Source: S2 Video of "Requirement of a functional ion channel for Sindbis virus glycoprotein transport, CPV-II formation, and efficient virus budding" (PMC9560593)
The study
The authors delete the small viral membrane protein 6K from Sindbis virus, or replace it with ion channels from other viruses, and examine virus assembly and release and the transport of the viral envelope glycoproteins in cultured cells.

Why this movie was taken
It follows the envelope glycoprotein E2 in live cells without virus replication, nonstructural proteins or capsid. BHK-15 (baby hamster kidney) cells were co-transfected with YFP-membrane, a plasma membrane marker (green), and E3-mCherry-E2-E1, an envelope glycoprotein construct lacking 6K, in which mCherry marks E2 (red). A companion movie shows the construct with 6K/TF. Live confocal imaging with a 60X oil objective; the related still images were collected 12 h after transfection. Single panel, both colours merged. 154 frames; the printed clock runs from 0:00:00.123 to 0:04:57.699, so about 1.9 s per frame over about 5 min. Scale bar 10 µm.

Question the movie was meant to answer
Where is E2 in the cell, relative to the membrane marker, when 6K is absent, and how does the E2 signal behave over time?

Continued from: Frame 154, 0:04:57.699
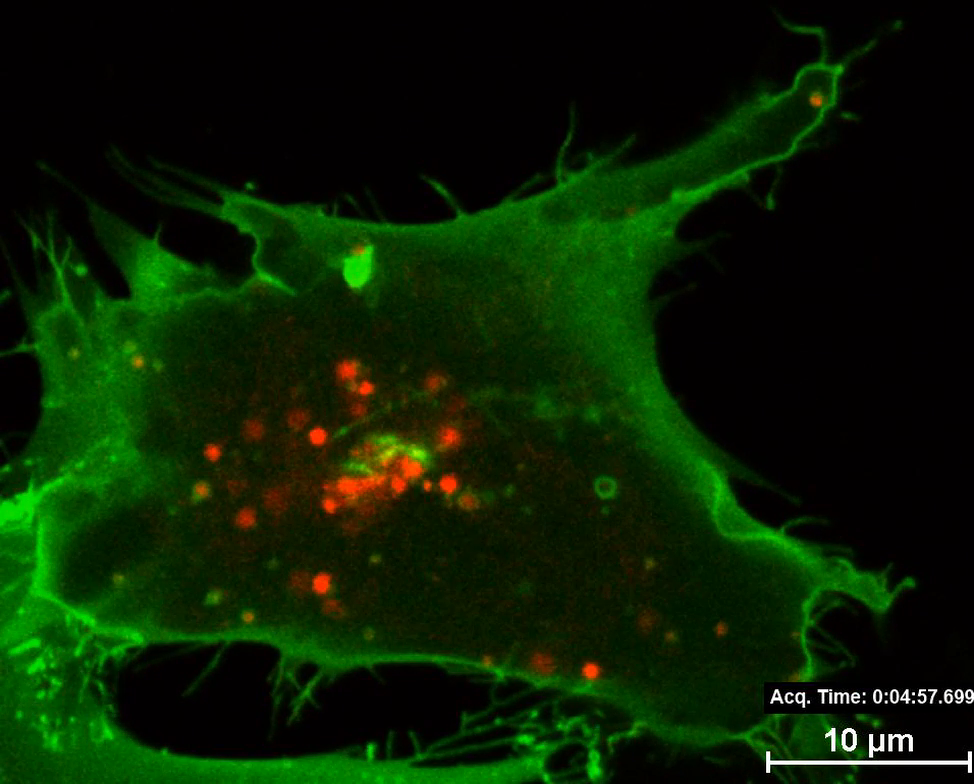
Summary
Sindbis glycoproteins made without 6K must rely on the host secretory pathway, and in this BHK cell E2 stays mainly in round internal bodies. At 0:00 many pack beside an internal YFP-membrane patch, probably Golgi or recycling endosomes, with others scattered outward and a few near the edge. Most remain parked, jostling and pairing without dispersing.

Transport still works for some. One body moves about 1.5 µm inward in the first 10 s, waits beside the cluster for over a minute, then streaks into contact with it by 1:24. From about 1:35 an elongated body, perhaps the same one, leaves that spot. It reaches 0.7 to 0.8 µm/s, arrives at the lower margin by 2:14 and fades by about 2:49; whether it fused is unknown. A small body parked at that margin since 0:35 runs about 4 µm along the edge from 3:43 to 4:11. These runs suggest motors on microtubules.

Meanwhile YFP-membrane filopodia remodel with only a trace of E2, and a YFP-membrane tubule about 5 µm long slides past an E2 body. Its rear end meets the body by about 4:30, then separates by 4:57.

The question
Largely answered for this cell. E2 sits in discrete, mostly central bodies, near but largely distinct from the internal YFP-membrane patch, as frames at 0:00, 0:58, 2:47, 4:05 and 4:57 all show. At the edge and filopodia its signal is only a few percent of the display range, while many bodies saturate it. That trace exceeds YFP bleed-through, judged by the neighbouring cell, so some surface E2 is possible. In the companion 6K/TF movie E2 covers the edge and filopodia at nearly half the range, roughly ten times more for similar YFP there, while many internal bodies remain. Over 5 minutes most bodies here stay put, with no build-up at the surface. Total E2 signal falls smoothly by nearly 40%, in parked bodies too, which fits bleaching rather than export.

The pair supports 6K/TF helping E2 reach the surface. But it is one cell each, with unknown expression levels and display settings, and the construct lacks TF as well as 6K. In virus that makes 6K, the mCherry tag itself slows E2 and limits its surface level to about 65% of normal (PMC4690852), so both cells carry that handicap. More cells, surface E2 staining and organelle markers are needed.

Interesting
1. Several small peripheral bodies show both markers, while most large ones show E2 with little YFP-membrane (0:00, 4:57). The small ones might be endosomes holding E2 retrieved from the surface, or secretory carriers. The difference is fairly clear; its meaning is uncertain. Antibody uptake by live cells, with Rab5, Rab11 and LAMP1 markers, would test this.

2. A YFP-membrane tubule meets an E2 body, then a gap opens (4:09 to 4:57), and the tubule shows no detectable E2. In the 6K/TF cell a similar tubule also reaches close to E2 bodies, so such encounters do not need 6K to be missing, but there the tubule carries visible E2. Tubules may therefore lack E2 here because little reaches the membrane that feeds them. I am fairly sure of the contrast in these two cells, not of the cause. Fast 3D imaging with Rab8 or Rab11 and labelled microtubules could test it.

3. A ring-shaped YFP-membrane vacuole stays nearly still and free of detectable E2 throughout. It may be a macropinosome or a stalled endosome. Ring-shaped bodies in the 6K/TF cell do carry E2, which would suit a compartment made from surface membrane. Its persistence is clear; its identity is a guess. Fluorescent dextran uptake and endosome markers would help.

